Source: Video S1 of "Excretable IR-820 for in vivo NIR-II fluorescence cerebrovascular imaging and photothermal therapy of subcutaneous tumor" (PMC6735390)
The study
The authors test the near-infrared dye IR-820 in mice, as a contrast agent for fluorescence imaging in the second near-infrared window (NIR-II, 900-1700 nm), including imaging of brain blood vessels, and as an agent for laser heating of tumours.

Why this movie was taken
It is part of the high-magnification imaging of brain vessels. An anaesthetised ICR mouse with a glass cranial window received IR-820 intravenously (0.5 mg/mL, 200 µL). The brain was excited at 793 nm through a 70× endoscope objective (NA 0.7), and emission beyond 1200 nm was recorded with an InGaAs camera. Single greyscale panel; brightness reports IR-820 fluorescence, with the dye delivered into the blood. Wide-field, not confocal. The movie caption gives a depth of 150 µm; the main text cites this video for about 300 µm, so the depth is unsure. Exposure 100 ms per frame; the frame interval is not stated for this movie. No clock or scale bar is visible; 70× still images in the paper cover 226 × 181 µm, about 0.35 µm per pixel if the same field applies.

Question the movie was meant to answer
What structure, and what motion if any, can be resolved in brain vessels at this depth and magnification?

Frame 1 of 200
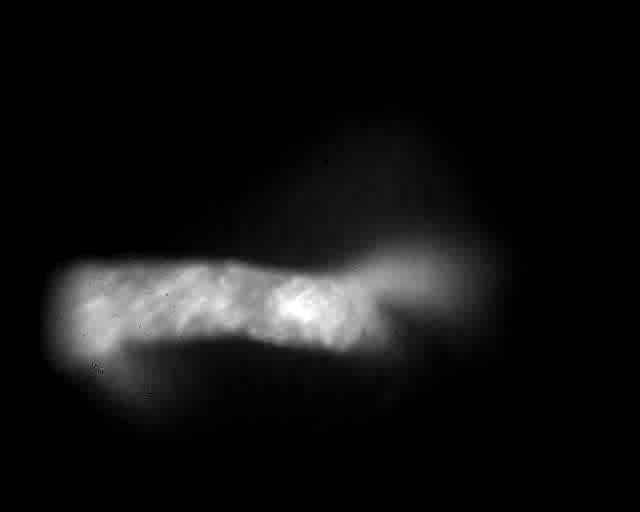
The system is a stretch of the living mouse brain's circulation, which carries oxygen and nutrients through endothelium-lined vessels sealed by the blood-brain barrier. IR-820 was injected into the blood, where dyes of this family largely bind plasma proteins such as albumin. It should therefore label plasma, while red cells exclude it and show as darker gaps.

Here one vessel segment is filled with dye, and its walls stand out against dark parenchyma, so there is no obvious gross leakage. The lumen is roughly 25-27 µm across if the stills' field applies, too wide for a capillary and fitting a small venule or arteriole; one frame cannot say which. Blurred extensions at both ends are probably branches or continuations leaving the focal plane.

The lumen is mottled, with oblique streaks and one very bright patch. The mottling could be red-cell clusters amid plasma, or dye held at the wall. At the millimetres-per-second speeds known for healthy vessels this size, cells would smear during a 100 ms exposure, so real grain would imply slow flow or fixed structure. The patch could be a deeper vessel joining below, local dye accumulation, or uneven excitation. Later frames can test this: blood-borne texture should travel along the axis, while wall-bound texture should stay put.

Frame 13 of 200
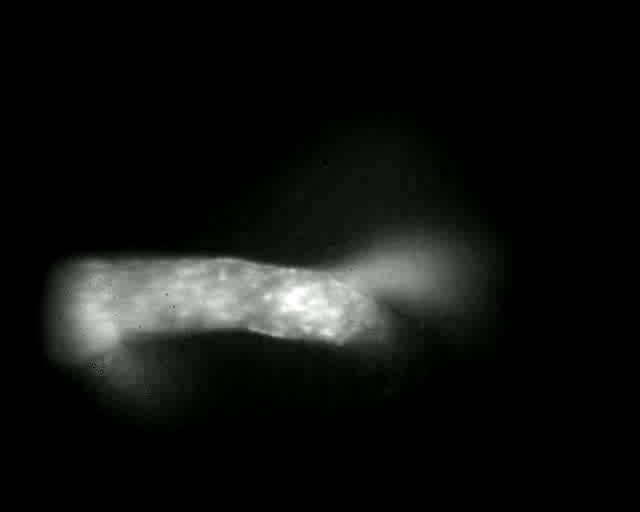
The vessel is carrying two kinds of texture. Several bright puncta, including one just inside the upper wall and a row along the lower wall, keep roughly the same place relative to the wall from about frame 5 onward, so they are not moving with the blood. They probably mark dye held at or in the endothelium, or on adherent leukocytes; this label cannot separate these. Between them much of the luminal grain also keeps its place, and only a smaller part changes from frame to frame. No feature can be followed along the axis, so neither flow direction nor speed can be read; the changing part could be blood moving too fast for this sampling.

The oblique streaks of frame 1 are gone by frame 3, as thin bright wall edges appear. Both walls shift together by about 2 µm over the first four frames, if the stills' field applies, with no change in calibre, so the tissue or the focus moved and the vessel did not constrict. Those streaks may therefore have been motion blur. The lower continuation beyond the branch extends at 2-3 and again at 9, shrinking in between and by 13, as if that segment moves in and out of focus.

The brightest patch stays put, arguing against a passing dye-rich clump and favouring a deeper junction or uneven excitation.

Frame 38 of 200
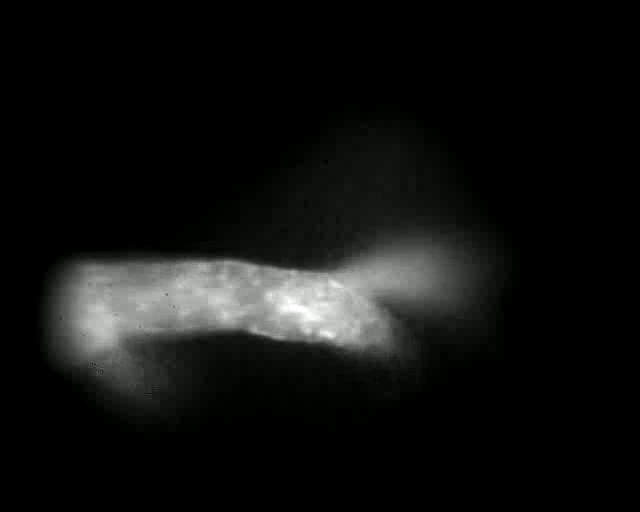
The vessel keeps its calibre and its dye over this interval, with no net vasomotion and no growing haze in the parenchyma to suggest leakage. The wall-associated puncta persist: the spot inside the upper wall near the branch and the row along the lower wall recur in nearly the same places, though their sharpness varies. A darker band across the lumen, just beside the brightest patch, also stays put. A passing red-cell cluster would not do this, so some of the mottling is probably uneven dye on the near or far wall, projected over the lumen in wide-field.

Part of the grain within the bright patch changes without a trackable axial shift, leaving flow unmeasured. The vessel's lower continuation beyond the branch lengthens and shortens repeatedly: it is extended near 14, 20-21, 24, 28, 32 and 36-37, usually growing within a frame or two and then shrinking over several. A segment that comes and goes every few frames while calibre holds is not filling or dilating, so I read it as rhythmic brain motion, perhaps respiratory, tilting or shifting that segment through focus.

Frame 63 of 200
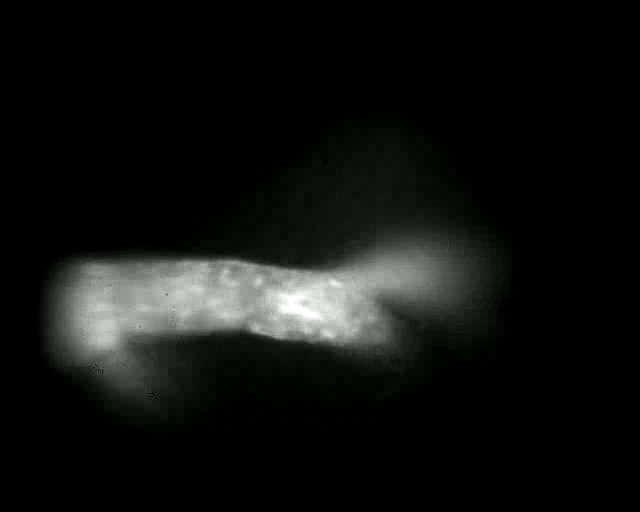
The vessel stays in a steady state, with no lasting change in calibre, no growing dye haze in the parenchyma, and plasma IR-820 still filling the lumen. The lower continuation past the branch keeps cycling: it is extended at 42, 47, 52, 55 and 60 and short by 46, 51, 54 and 59, about one cycle every five frames. Such a regular rhythm strengthens the reading of brain motion carrying that segment through focus. Each frame takes at least its 100 ms exposure, so a cycle lasts at least about half a second. That would fit breathing, which runs at about 75-97 per minute in anaesthetised mice (PMC4858227), if frames follow one another closely; the faster mouse heartbeat could appear this slow only through undersampling.

The puncta near the branch and along the lower wall persist. Another spot, under the upper wall beside the dark band, is faint at 38 and crisp at 63 in nearly the same place, as expected of a wall-held structure sharpening with focus.

The bright patch partly changes its internal pattern but does not travel along the axis. Fast flow should blur smooth within 100 ms, so some of this change may be fixed wall texture shifting through focus, and flow remains unmeasured.

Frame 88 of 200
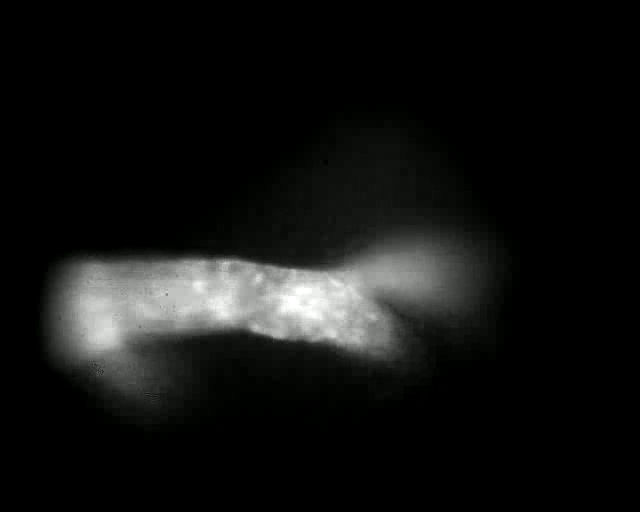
The vessel continues its rhythmic passage through focus, and more of its fixed wall sites come into view, so much of the luminal texture belongs to the wall and not to passing blood. The lower continuation is extended at 66, 71, 76-77 and 87-88 and shrinks in between (64, 70, 75, 80-81, 86), one cycle about every five to six frames. An oblique streak in the brightest patch appears at 63 and again at 80, when the continuation is short, and the patch is broader and more granular at 71 and 88, when it is extended. This is only a tendency: across the interval the patch's pattern follows the rhythm weakly, so focus explains part of its change and passing blood may supply the rest.

The spot beside the dark band stays in place throughout, as a wall-held object should. Beyond the dark band, another compact spot becomes distinct from about 76 onward and keeps its site, so it is probably a wall-held structure gaining focus. Calibre is stable, with no growing parenchymal haze. Flow remains unmeasured.

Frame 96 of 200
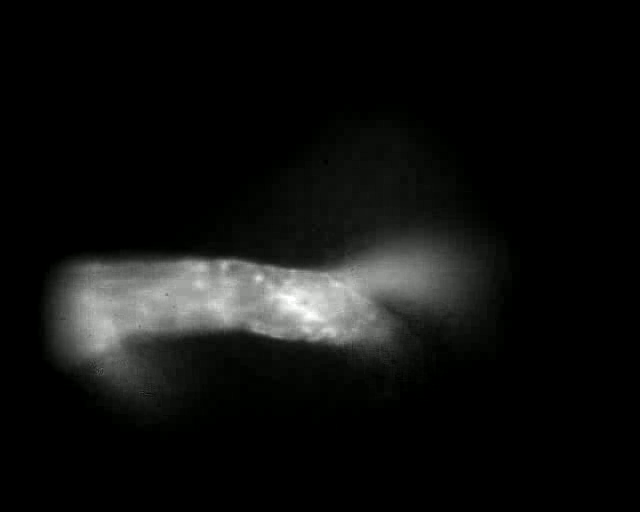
The vessel's wall and most of the texture over its lumen hold still while a smaller part of the grain changes from frame to frame. The spot beside the dark band keeps its place throughout, blurring at 92 and crisp at 96, the spot farther beyond the band also holds its site, and the row along the lower wall persists, as dye held at the wall should.

The lower continuation shortens at 91, extends at 93-94 and shortens again by 96, another turn of the focal rhythm. The bright patch does not follow it strictly: an oblique streak appears at 89 and 92 with the continuation still visible, while at 91 the patch is compact and granular. Focus shift alone therefore does not explain all the grain. Plasma and red-cell clusters changing between exposures could add to it, although nothing can be followed along the axis, so flow speed and direction remain unmeasured.

Patches across the dark band fade by 95-96, perhaps through defocus or changing blood content. Calibre is stable, and no dye haze builds outside the wall.

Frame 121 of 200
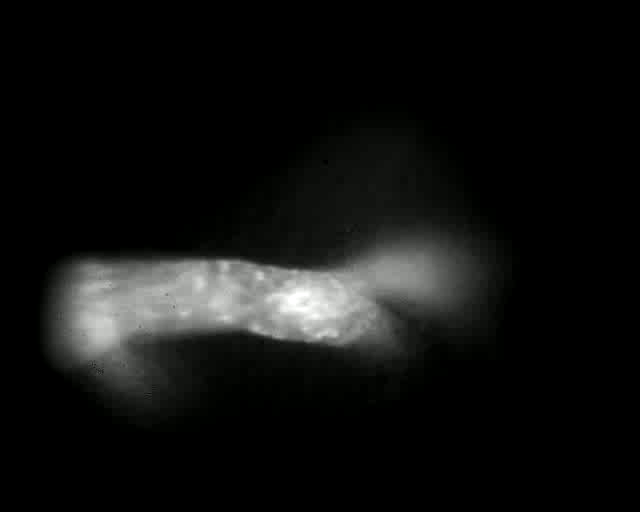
The vessel remains dye-filled and steady in calibre, while structures held at its wall account for most of the texture beyond the dark band. The small spots there that had dimmed by 96 are brighter again at 109 and distinct at 121, in nearly the same places. I would therefore favour focus over changing blood content for that fading. A compact spot has also become clear on the upper wall itself and is brighter by 121, either a wall site coming into focus or one gathering dye. The spot beside the dark band has edged slightly closer to the upper wall, by less than 1 µm if the stills' field applies, so it is held but not perfectly fixed relative to the outline. The row along the lower wall is crisp at 121.

The brightest patch still changes in part, from an oblique streak at 96 to compact at 104, broad at 109 and compact again by 121, without moving along the axis. The lower continuation keeps its rhythm, extended near 98, 104, 111 and 117 and short at 102, 110 and 121, consistent with continuing brain motion. Faint axial streaks at the vessel's far end at 121 could be blood smeared by flow during exposure, but one frame cannot establish that. Flow remains unmeasured, and no leakage haze builds.

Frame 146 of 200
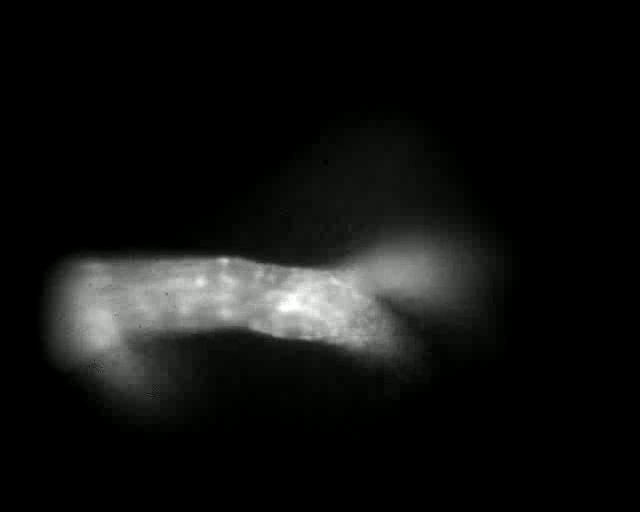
The vessel stays dye-filled and steady in calibre, and its wall continues to hold bright structures. The spot on the upper wall beyond the dark band, and another just inside it, sit in nearly the same places at 121 and 146. The punctum near the branch is distinct at 129 and 138, weaker in between and faint by 146, yet it returns to the same site, as dye held at the wall would.

The spot beside the dark band is crisp at 121 and 125 and weaker from 129 onward, but it is still present. It lies a little nearer the upper wall than when it first sharpened, and a second small spot is appearing next to it on the branch side. New puncta also show at the lower wall near the branch. With the outline unmoved, this gradual change of visible sites suggests a slow change in focal depth, or a slight roll of the vessel under the view, more than cells detaching.

The lower continuation goes on cycling, short at 128, 133-134 and 145 and extended at 122-123, 130, 135-136 and 141, again as expected of rhythmic brain motion. The bright patch changes without travelling along the axis. The axial streaks at the far end are no longer clear at 146, so they add no firm evidence of flow. No leakage haze builds.

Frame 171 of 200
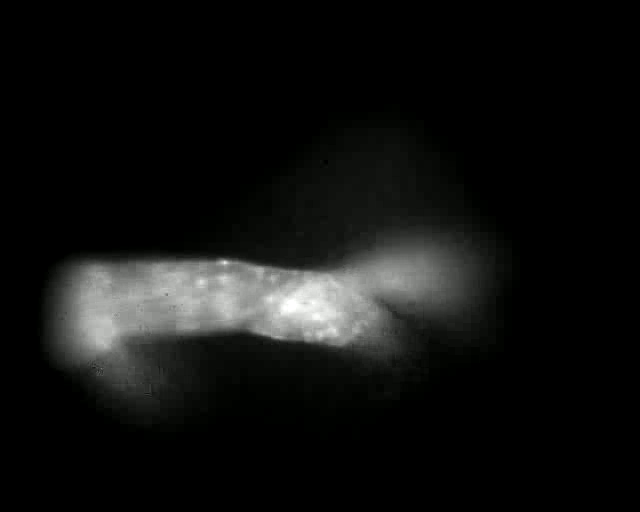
The vessel keeps its calibre and its plasma dye. Axial streaking appears beyond the dark band at 150, 154 and 163, then near the lower wall at 171, while the wall spots remain compact. Red cells and labelled plasma smearing during each exposure would produce this. However, the changing part of the texture has been drawn out along the axis to about the same degree throughout the movie so far, so these frames add little new, and the vessel's alignment with the camera rows could contribute. Nothing travels along the axis from one frame to the next; direction and speed stay unmeasured.

The upper-wall spot holds its site and is sharp at 171. Two small spots under the upper wall beside the dark band are distinct at 159-167, the one weak since 129 and its newer neighbour, so cell detachment now looks unlikely. Since about frame 60 the first of these, and the spot farther beyond the band, have crept toward the upper wall by some 2 µm, if the stills' field applies, while the outline stayed put. Moving the same way, across and not along the vessel, they fit a slow roll or tilt of the wall under the objective better than individual crawling cells. The lower-wall cluster near the branch brightens at 150, dims at 154 and reappears by 163-171.

The lower continuation keeps its cycle of about five to six frames, consistent with rhythmic brain motion. The bright patch changes around a stationary core, and no leakage haze builds.

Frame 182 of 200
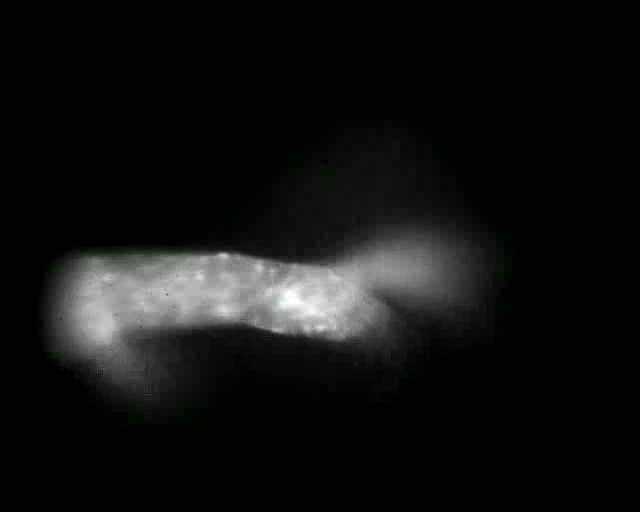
The vessel is displaced as one unit between 181 and 182, so this is brain tissue moving under the objective, not constriction or dilation. Both walls move by the same amount toward the upper-wall side, roughly 2 µm if the stills' field applies, and calibre does not change. The upper-wall spot and the small spots under that wall travel with them, the clearest evidence so far that these are attached to the vessel. Breathing or heartbeat could drive this, but without a frame interval the cause cannot be assigned.

The bright patch's core shifts the same way even as its internal grain keeps changing, which weakens my earlier alternative of uneven excitation and favours a structure in or beneath the vessel, perhaps a junction.

The lower continuation is extended at 173 and again at 177-178, with a short phase at 176, and is short once more by 181-182, so its rhythm continues. The axial streaks of 171 give way to a spotted pattern by 180-182, so they remain weak evidence of blood flow, with speed and direction unmeasured. No leakage haze builds.

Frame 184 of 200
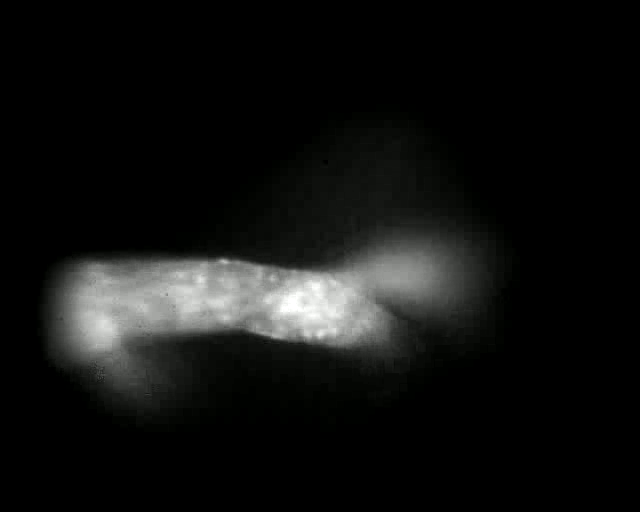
The brain tissue shifts back, carrying the vessel toward its lower-wall side and almost exactly to where it lay at 180-181, with its calibre unchanged. The walls hold almost still from 182 to 183, then move together by about 2 µm by 184, if the stills' field applies. A displacement that reverses within two frames is tissue motion, probably with breathing or pulse. The upper-wall spot, the clearer spot beneath that wall and the lower-wall row all keep their places relative to the vessel, which again supports dye held at the wall over blood-borne cells.

The lower continuation already extends farther at 183, before the sideways return, and stays so at 184 as the bright patch becomes broad and granular. The depth change suggested by this segment therefore need not coincide with the sideways step. The patch's grain and one small spot under the upper wall had also changed by 183, while the walls were nearly still, so sideways motion alone cannot explain the texture; focus change or moving blood could. No grain can be followed along the axis, and no leakage haze builds.

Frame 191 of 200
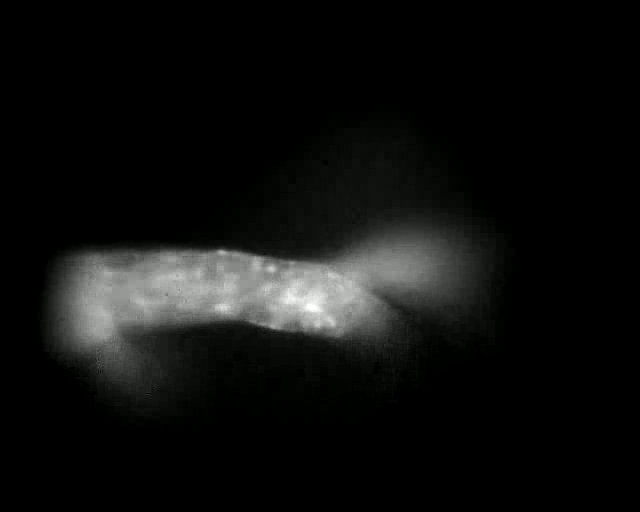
The brain tissue keeps moving under the objective, carrying the vessel toward its lower-wall side until 188, after a small opposite step at 185, then back toward its upper-wall side to 191 with the largest step at 190-191. That return is roughly 5 µm if the stills' field applies. Both walls travel together and calibre is unchanged, so this is not vasomotion; breathing or pulse may drive it, though the excursion is larger than any earlier in the movie.

The upper-wall spot and the spot beneath it, beside the dark band, stay the same distance apart throughout, so both ride with the vessel. A spot well inside the lumen outline beyond the dark band also holds its offset at 184, 186, 187 and 189, then fades by 191. It is therefore probably on the near or far wall, projected over the blood.

The bright patch goes from broad to compact, and its brightest point at 191 lies near a site already bright at 187, hinting at fixed sites changing focus. Flow remains unmeasured, and no leakage haze builds.

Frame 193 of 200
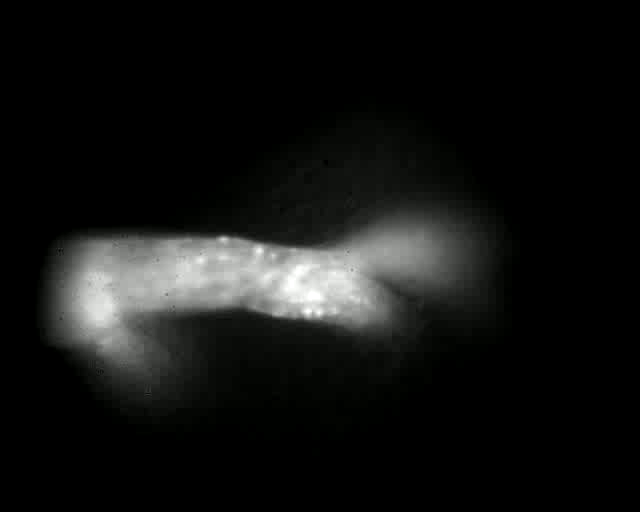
The brain tissue carries the vessel further in the direction it moved at 188-191, toward the upper-wall side. It moves less than 1 µm to 192, then jumps by 193, about 4 µm if the stills' field applies. Both walls travel equally and calibre is unchanged, so this remains tissue motion, not vasomotion. The drift now runs one way for five frames, nearly a full cycle of the earlier focal rhythm, so breathing or pulse alone becomes a less complete explanation.

Several fluorescent sites ride with the wall. Three puncta in the lower-wall cluster keep their spacing from 192 to 193, and the brightest patch's brightest point shifts by about the same amount, so at least this part is probably fixed dye on or beneath the vessel. An oblique streak sharpens beside it.

Two spots beneath the upper wall keep their positions but exchange prominence: the one nearer the branch fades as its neighbour brightens. With both end branches becoming clearer, this suggests a change in depth. My earlier "spot beside the dark band" may therefore sometimes have conflated two neighbouring sites. Flow remains unmeasured, and no clear leakage is visible.

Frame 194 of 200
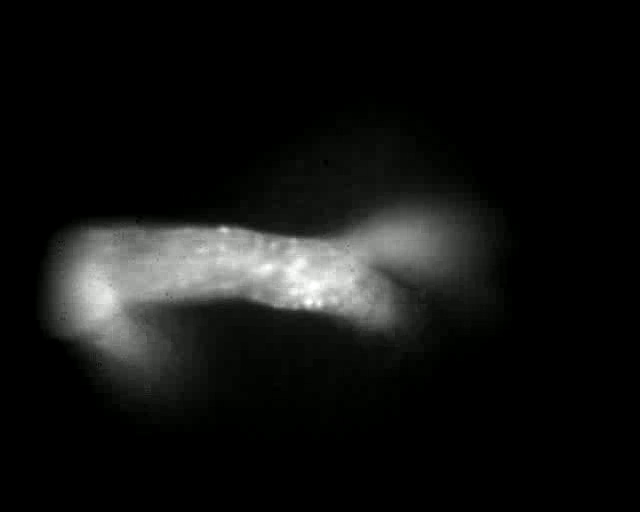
The brain tissue carries the vessel sideways again in one frame, toward its upper-wall side by about 3.5 µm if the stills' field applies. Both walls move equally and calibre is unchanged, so the vessel is being displaced, not constricting or dilating. The shift keeps adding up in one direction, so besides breathing or pulse a movement of the animal or of the objective is possible.

Much of the lumen's texture travels with the wall. The upper-wall spot, the lower-wall cluster, the brightest patch's brightest point and a spot beyond the dark band all shift by nearly the same amount. The small patch beside the brightest one also rides along while brightening, suggesting a fixed site gaining focus. This strengthens the case for dye held on or beneath the vessel.

The exchange of prominence seen at 193 reverses: of the two spots under the upper wall, the one nearer the branch persists while its neighbour nearly vanishes. With the lower continuation extending and turning granular, this again suggests movement in depth. Flow remains unmeasured, and no leakage haze builds.

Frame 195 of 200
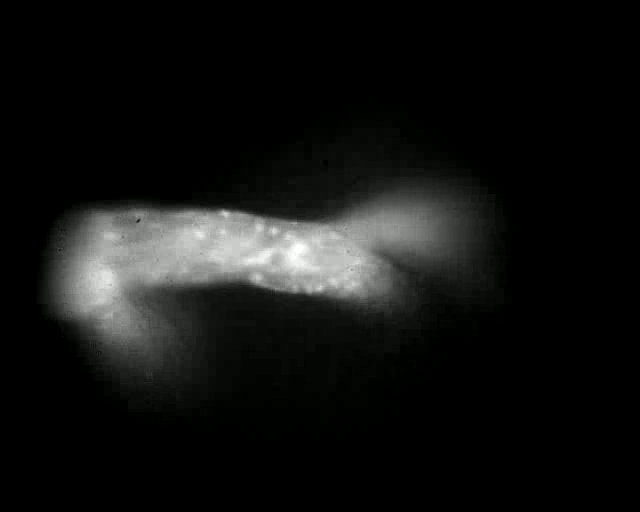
The brain tissue carries the vessel farther toward its upper-wall side, in a larger step than at 194, about 6 µm if the stills' field applies. Both walls move together with calibre unchanged, so this is still displacement and not vasomotion. The steps since 188 add up to almost 19 µm, far beyond the micrometre-scale wobble seen before 180, so ordinary breathing or pulse is no longer a sufficient explanation and a larger movement of the animal, brain or objective is likely.

The upper-wall spot and a spot beyond the dark band ride along at nearly fixed spacing, as wall-held dye should. Other sites change prominence: both spots under the upper wall are now distinct, a spot appears at the lower wall below the dark band, and the lower-wall cluster dims. With the lower continuation shortening, this favours another depth shift.

The brightest patch's peak moves to a site already bright at 194, while the small patch beside it gives way to an oblique streak. The "brightest point" is therefore not one lasting object, as my last two notes might imply, but probably several sites trading focus, although moving blood could contribute. Flow remains unmeasured, and no leakage haze builds.

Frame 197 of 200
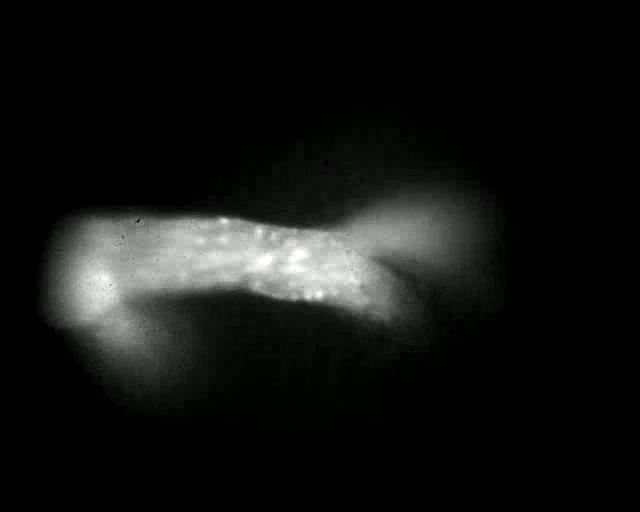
The brain tissue reverses, carrying the vessel back toward its lower-wall side, with the larger step at 195-196 and a smaller one by 197. Both walls move about equally (roughly 2.5 µm in all, if the stills' field applies) and calibre is unchanged, so this is partial recoil of the displaced tissue, without vasomotion; only a small part of the shift since 188 is recovered.

Two spots beyond the dark band, inside the upper wall, nearly vanish at 196 and return at 197 with almost the same spacing and the same offset from the upper-wall spot. Circulating cells would be unlikely to rebuild that pair, so it is probably dye held at the near or far wall. The two spots nearer the branch do the opposite, brightening at 196 and dimming at 197, which suggests that different depths come into focus in turn. The lower continuation lengthens again and turns granular.

The oblique streak in the brightest patch becomes a compact spot, while the patch's core moves with the vessel. Soft axial streaks at 196-197 could be smeared blood, but flow remains unmeasured. No leakage haze builds.

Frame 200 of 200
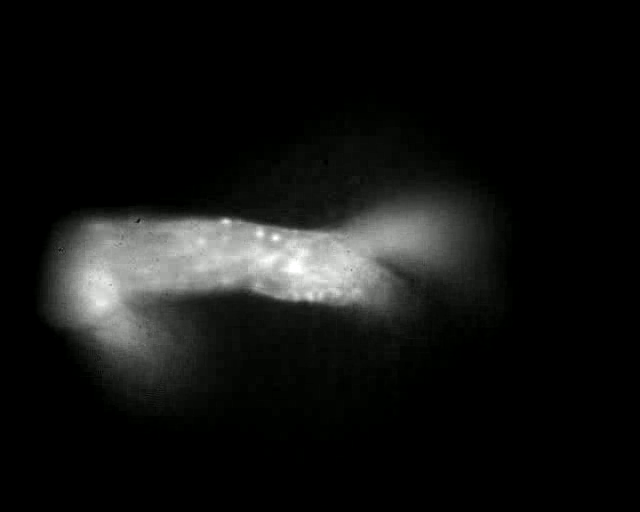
The brain tissue settles sideways while the focal level through the vessel apparently keeps changing, so its dye sites trade prominence with almost no lateral displacement. The walls and upper-wall spot move by less than 0.5 µm, if the stills' field applies, and calibre is unchanged.

The two spots under the upper wall nearer the branch return at 198 and stay distinct through 200 at the same sites. Meanwhile the pair beyond the dark band fades, the lower-wall cluster softens into a finer row and the lower continuation shortens. This supports wall-held dye at different depths, with breathing or pulse a possible cause of the remaining focus change.

The bright patch passes from an upper spot through an oblique streak to a compact spot nearer the lower wall. Its peak shifts mainly across the vessel, not along it, so this is poor evidence of flow and better fits several sites exchanging focus.

The movie ends having resolved the vessel outline, micrometre-scale fluorescent sites and tissue motion. Blood flow remains unmeasured, and no leakage haze has built.

